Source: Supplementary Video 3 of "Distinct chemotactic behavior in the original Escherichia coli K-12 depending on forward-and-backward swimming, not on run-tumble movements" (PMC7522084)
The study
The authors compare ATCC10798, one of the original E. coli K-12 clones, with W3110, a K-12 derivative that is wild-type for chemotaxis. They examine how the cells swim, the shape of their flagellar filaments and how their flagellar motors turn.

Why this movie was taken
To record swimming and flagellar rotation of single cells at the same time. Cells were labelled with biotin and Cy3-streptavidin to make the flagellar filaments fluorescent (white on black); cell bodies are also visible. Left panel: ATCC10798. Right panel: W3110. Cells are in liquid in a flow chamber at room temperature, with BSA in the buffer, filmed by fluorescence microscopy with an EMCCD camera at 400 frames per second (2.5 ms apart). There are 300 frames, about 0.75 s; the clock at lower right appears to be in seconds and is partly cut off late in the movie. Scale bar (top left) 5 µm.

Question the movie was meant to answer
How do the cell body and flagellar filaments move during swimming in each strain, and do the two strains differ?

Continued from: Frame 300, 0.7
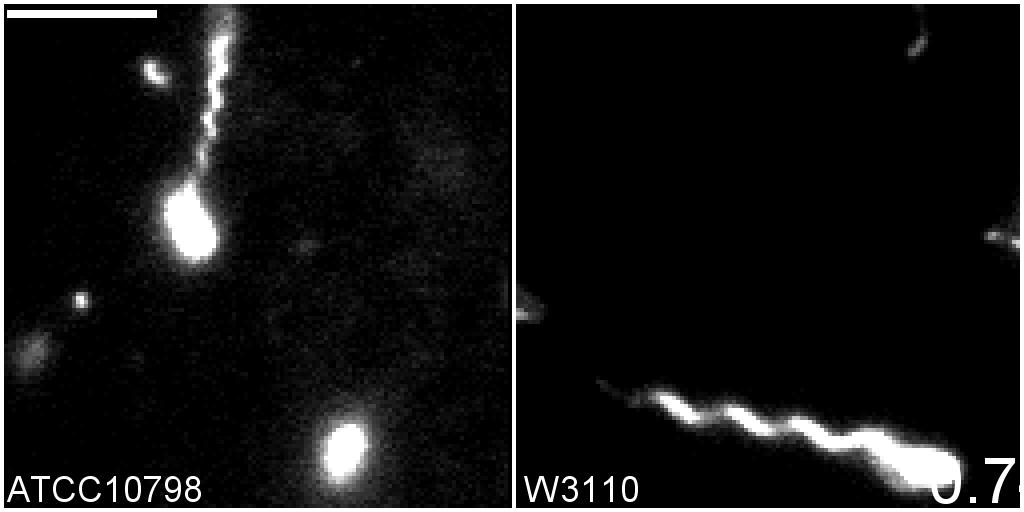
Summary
E. coli swims when rotary motors turn helical filaments through flexible hooks while the body counter-rotates; helix handedness and rotation direction together set push or pull. From 0.0 to about 0.75 s, the main ATCC10798 cell was pulled filament-first, travelling about 5.6 µm (roughly 7.5 µm/s). Its single visible helix kept a tight pitch of about 1.1 µm, resembling the curly form, and its waves always ran from tip to body, at about 95 Hz early and 60–70 Hz from about 0.45. Coils that faded around 0.2–0.35 returned by 0.4, fitting focus changes. Its off-centre body swung slowly, at about 6 Hz and later near 4 Hz. A neighbouring cell with similar coils, also running tip to body, moved mostly filament-first. The first W3110 cell was pushed body-first at about 15–20 µm/s ahead of a bundle of roughly 2.4 µm pitch whose waves ran from body to tip, and left the field from about 0.3. Its shorter filament splayed at 0.1 and rejoined by 0.2 without a course change. A second W3110 cell entered at 0.1–0.2 and was pushed at about 18–28 µm/s, rocking rapidly. No cell clearly tumbled or reversed.

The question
The movie largely answers how these cells move. In the sampled cells ATCC10798's filament leads and its body follows (compare 0.0, 0.3, 0.5 and 0.7), whereas W3110's body leads and its bundle trails (first cell 0.0–0.3, second cell 0.3–0.7). The waves run toward the body in ATCC10798 and away from it in W3110, so the rotating helices themselves account for pull and push. ATCC10798 has tight coils, W3110 longer waves and multiple strands (0.1). Body swings appear in both and are slower in ATCC10798, consistent with counter-rotation. Handedness is not read here, but in the study's surface recording ATCC10798's filament has the same spacing and slants like one captioned right-handed curly. If so, pulling comes from counterclockwise rotation, the direction that also makes a left-handed normal bundle push. With about two cells per strain and under one second, strain-wide behaviour and switching frequency are not established.

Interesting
First, ATCC10798's body swings at 4–6 Hz, whereas the second W3110 cell rocks about every 22–25 ms, although their filaments turn at similar rates (roughly 60–105 and 65–90 Hz). Filament speed therefore does not explain the difference; a single thin curly helix may simply need little torque, while several W3110 motors add theirs. Within ATCC10798, filament and body slow together, as torque balance predicts. The rates are measured, the cause uncertain. Measuring body roll against filament number, pitch and motor speed would test this.

Second, W3110's shorter filament splayed and rejoined while the cell held course. This could be loose bundling, or one motor's brief reversal being outvoted by the others. The event is clear, the cause open. Repeating it in a cheY deletion, whose motors turn only counterclockwise, would separate these.

Third, ATCC10798's body points up to about 60° away from a nearly straight helix, yet the cell keeps its course. A compliant hook may tolerate this under pulling load, where a pushed hook could buckle. The angle is well supported in one cell, the mechanism a guess. Three-dimensional tracking, with stiffened hooks for comparison, would test it.

